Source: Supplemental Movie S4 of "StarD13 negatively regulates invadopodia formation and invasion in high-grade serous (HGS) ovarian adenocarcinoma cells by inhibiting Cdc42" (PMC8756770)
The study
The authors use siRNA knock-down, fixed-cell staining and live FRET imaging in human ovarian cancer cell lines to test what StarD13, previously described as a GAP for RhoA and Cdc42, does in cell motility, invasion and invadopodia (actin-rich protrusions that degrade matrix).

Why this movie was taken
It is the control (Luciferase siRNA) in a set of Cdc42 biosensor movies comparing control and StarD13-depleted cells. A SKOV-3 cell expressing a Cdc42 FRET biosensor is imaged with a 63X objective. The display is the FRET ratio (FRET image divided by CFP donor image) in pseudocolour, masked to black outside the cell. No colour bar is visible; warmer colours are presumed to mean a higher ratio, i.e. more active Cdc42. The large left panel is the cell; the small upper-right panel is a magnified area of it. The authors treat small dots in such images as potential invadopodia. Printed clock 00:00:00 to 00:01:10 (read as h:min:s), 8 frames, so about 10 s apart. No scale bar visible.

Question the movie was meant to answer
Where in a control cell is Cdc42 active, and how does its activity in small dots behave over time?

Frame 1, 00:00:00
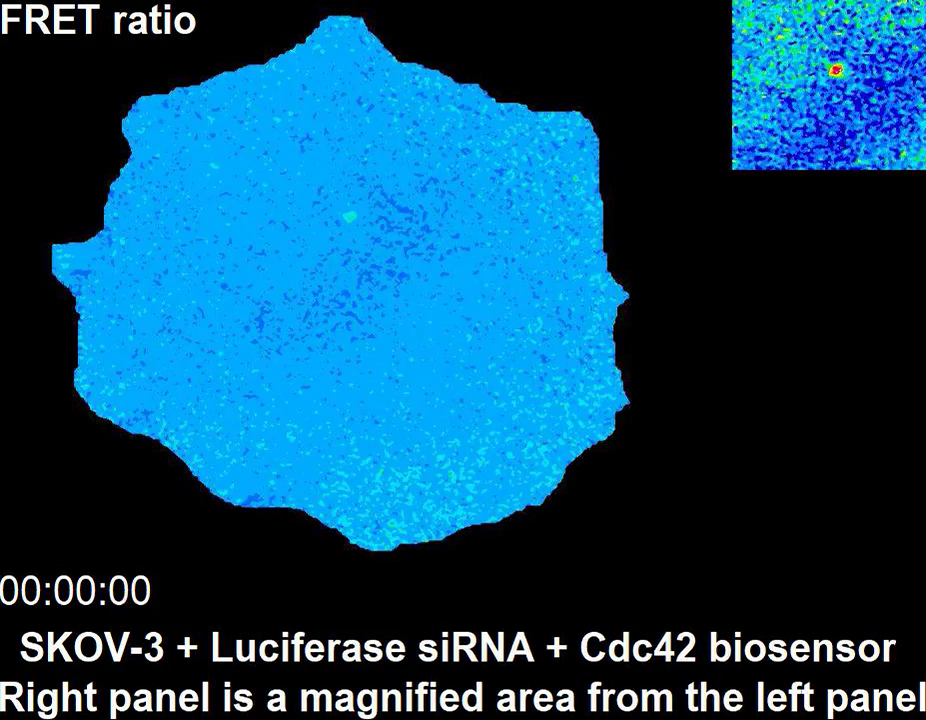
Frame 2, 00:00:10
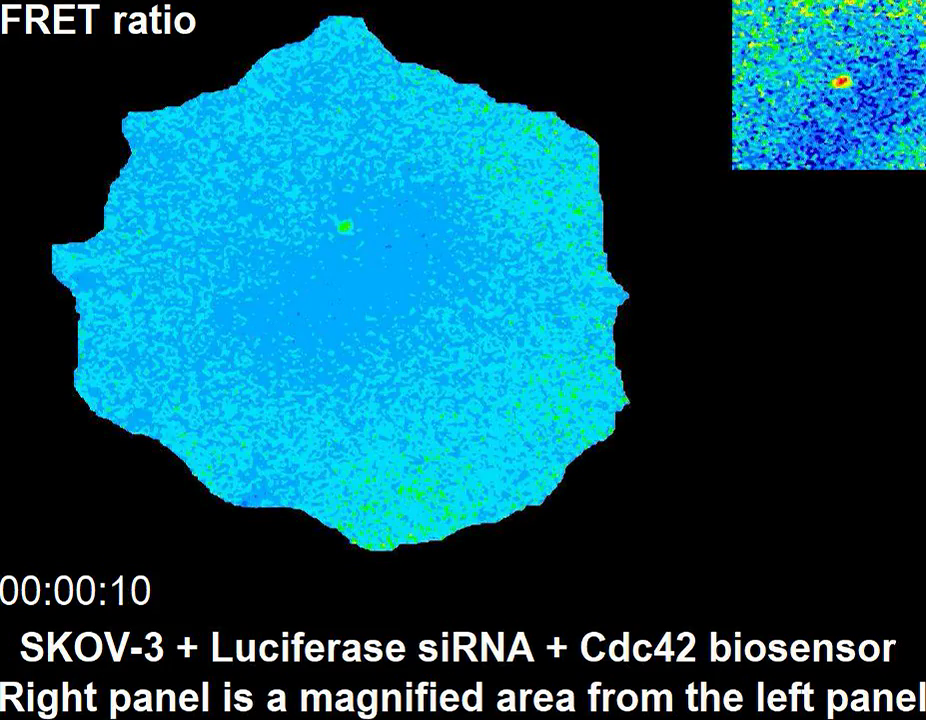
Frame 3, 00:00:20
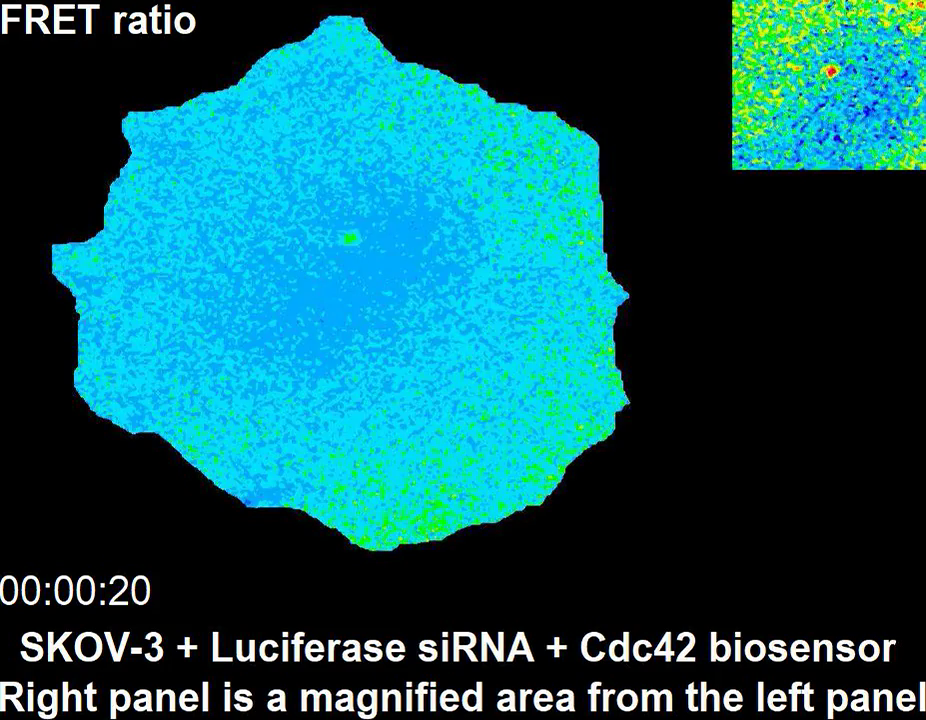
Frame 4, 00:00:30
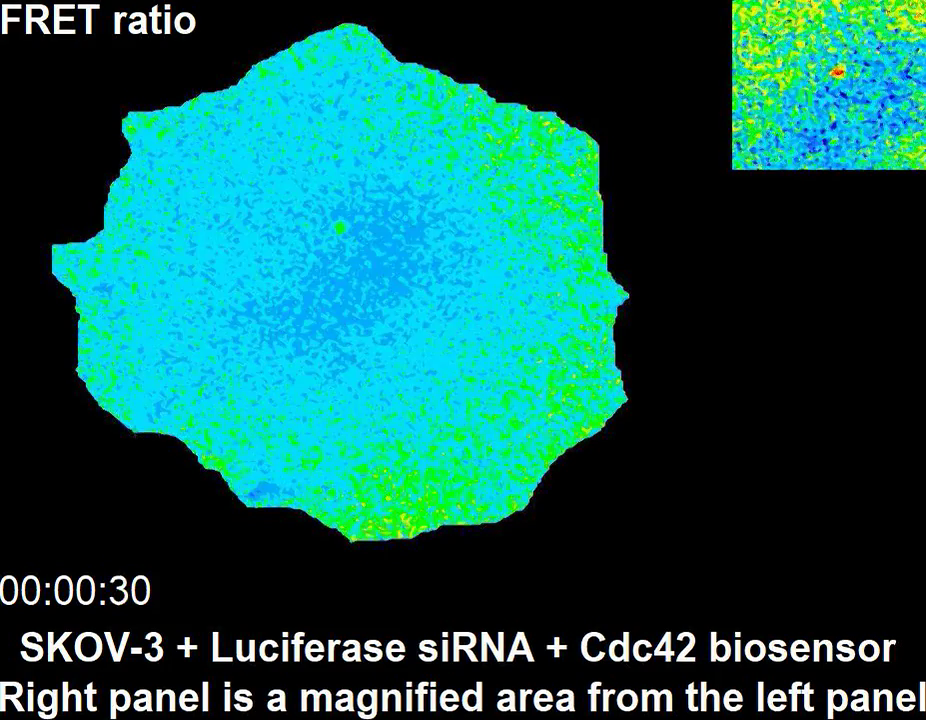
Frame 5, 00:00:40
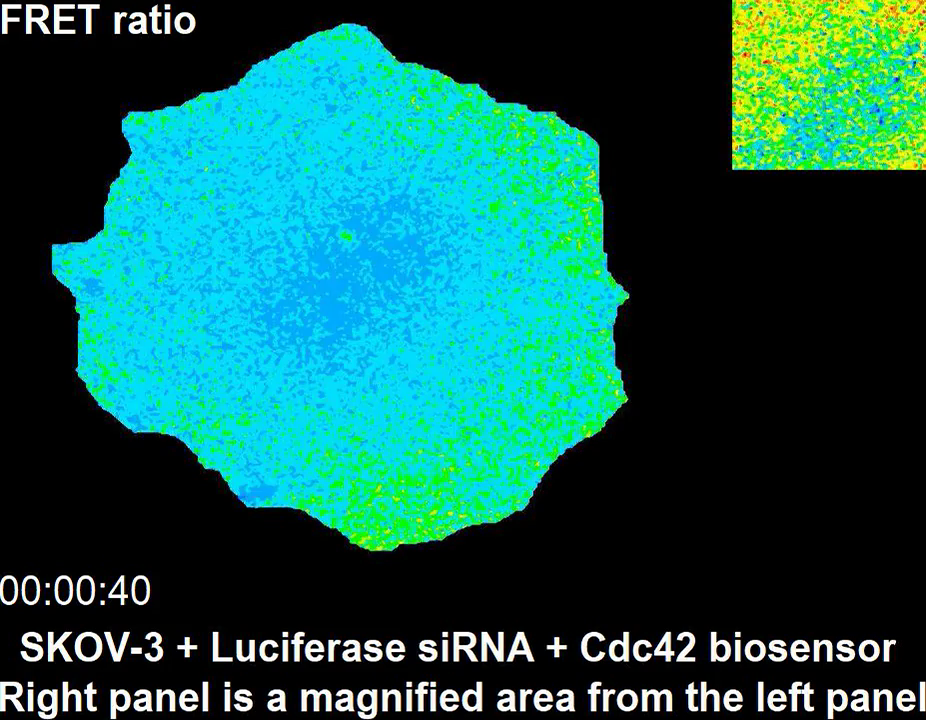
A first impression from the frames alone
A mobile high-ratio site rises within 10 s, persists for nearly a minute and is lost by 70 s. Frames: the dot is weak at 0 s, about one band higher at 10 s while its surroundings rise less, and stays in a similar high band through 50 s. It is a broken patch at 60 s and absent at 70 s, and it wanders by about 1-2.5% of cell width per frame. Established: Cdc42 acts on Golgi and endosomal membranes as well as at invadopodia. Inference: the wandering, the site beside the central region and the donor dimming noted in companion Movie S3 favour a sensor-bearing carrier that moves out of focus or disperses over in-place GTP hydrolysis in an anchored invadopodium. If so, counting such dots would partly measure trafficking or sensor accumulation.

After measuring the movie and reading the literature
Active Cdc42 dot moves and loses its sensor
In the one control cell filmed, the single spot read as losing Cdc42 activity wanders, and its concentrated sensor drops about threefold in one 10-second step near the time the signal fades, so the loss need not mean Cdc42 being switched off in place; what the spot is was not tested.

What could not be tested comes first: nothing here identifies the structure, there are no z-stacks, no raw FRET image and no second control cell. Every claim concerns one dot in one cell.

The dot is real. It exceeds all random interior windows in seven of eight frames, marginally in the seventh, and is gone in the eighth. The early rise is doubtful: colour doubles, but after noise-slope scaling only frame 2 stands out. The dot wanders in the ratio movie and in the CFP channel of Movie S3. Over the first three frames its 24-px move far exceeds estimated drift (at most 3.3 px per axis). Later drift estimates disagree between channels, so those steps rest on a neighbour that barely moves.

Registering S3 to S4 altered the timeline. With a vertical scale of about 0.87, the noise of each ratio frame matches exactly one frame of S3's 'YFP' panel, inverted. That panel was therefore the divisor, although the Methods name the donor; swapped labels are the simplest inference. S4 frames 4 and 5 are exchanged relative to S3, and S4's last frame is S3's 80 s. Fig. 7E's later time labels appear affected. The whole-cell ratio rise follows dimming of the divisor (r -0.96).

Between 40 and 50 s the dot's sensor contrast fell from 40.1 to 13.8 in CFP and 17.0 to 6.2 in the YFP panel; a neighbour changed little, 30.4 to 28.1 in CFP. The ratio dot remained at 50 s, was weak at 60 s and absent by 80 s. The stated refuter, ratio loss with a stable donor, is not met. A mobile carrier dispersing or leaving focus is favoured, at about one in two.

Evidence against matters. The neighbour, with comparable sensor brightness, has no ratio dot, so accumulation alone fails. The ratio dot lies 3-5 px above its divisor dot, and at 50 s has no coincident divisor peak, so exposure timing or misregistration may inflate the ratio and its apparent survival. A disassembling invadopodium could also release sensor. In S6's first frame, dark spots sit near later bright dots (r 0.62) and bright spots look displaced (r only 0.34); this hints that the paper's 'recruited but inactive' stage may be misregistration.

The source paper reports the loss after about 1 min. Cdc42 activity at vesicle closure is known from the sensor paper. What remains is a cautious reinterpretation of one dot, and a frame-order and divisor problem. Raw timestamped channels, markers and many dots would decide it.

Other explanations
(1) Cdc42 inactivation in an invadopodium, or its disassembly (authors' reading includes inactivation): about 0.2. For: fixed cells show Cdc42 FRET spots compared with TKS5/TKS4 (Fig. 8F-G). Against inactivation in place: wandering and sensor drop. Disassembly with sensor release is not excluded.
(2) Channel misregistration or motion between exposures as the main cause of the ratio contrast: about 0.25. For: ratio dot lies 3-5 px above the matched denominator dot in frames 1-5, x offset -5 to +2; in S4 frame 4 denominator excess is 0.255 at its own peak but 0.004 at the ratio dot; frame 6 has no coincident denominator peak (nearest 9,12 px away). Against: aligned stack has no dark twin, and dot B makes no comparable bright spot.
(3) Bleaching/display drift as cause of the dot: about 0.05. It can explain the whole-cell rise: interior ratio versus divisor brightness r -0.96 (its last frame pair was S3 8 rather than the correct 9).
(4) Noise: rejected for frames 1-6.

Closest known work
Nearest: PMC8756770 (opened, source): same dot and its loss after about 1 min, read as an invadopodium losing GTP-Cdc42. Left as new: the motion, the sensor drop near the loss, and the frame-order and divisor checks. PMC4010534 (opened, passages): sensor paper; Movie S3 reports a burst of Cdc42 activity with vesicle closure in macropinocytosis, using simultaneous aligned channels and bleach correction. Same: Cdc42 activity at a vesicle; differs: fibroblast macropinosome, identity known. PMC8445963 (opened, passages): related GTPase TC10 on trafficking vesicles and endosomes and at invadopodia, with invadopodia lifetimes binned in 20 min; differs in GTPase and cells. PMC7487901 (opened, passages): same group, lung cancer cells, cell-average Cdc42 FRET; no dot tracking in the passages read. PMC2921345 and PMC8418531: abstracts only (motile Cdc42/N-WASP/Toca-1 vesicles; ratio-division artefacts).

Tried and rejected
Isotropic matching of S3 to S4 gave r about 0.03 and inconsistent offsets; allowing a vertical scale of about 0.87 gave r about -0.32. The S3 'CFP' panel as numerator or denominator: fine noise unrelated to the ratio (about 0.02); a CFP/YFP reconstruction gave only r about 0.04, but at the wrong scale and was not repeated. Pure shift dipole for dot A: no dark twin, though displacement remains. Accumulation alone: dot B. Measurements against or limiting my reading: phase-correlation drift disagrees between channels after frame 3; YFP position matches after 50 s jump by up to 8 px; the 50-s ratio dot has no coincident denominator peak; S6 frame-1 bright spots fit their displacement only weakly (r 0.34); S6-to-S5 matching failed for frames 5 and 11-13 and was weak for 9-10.

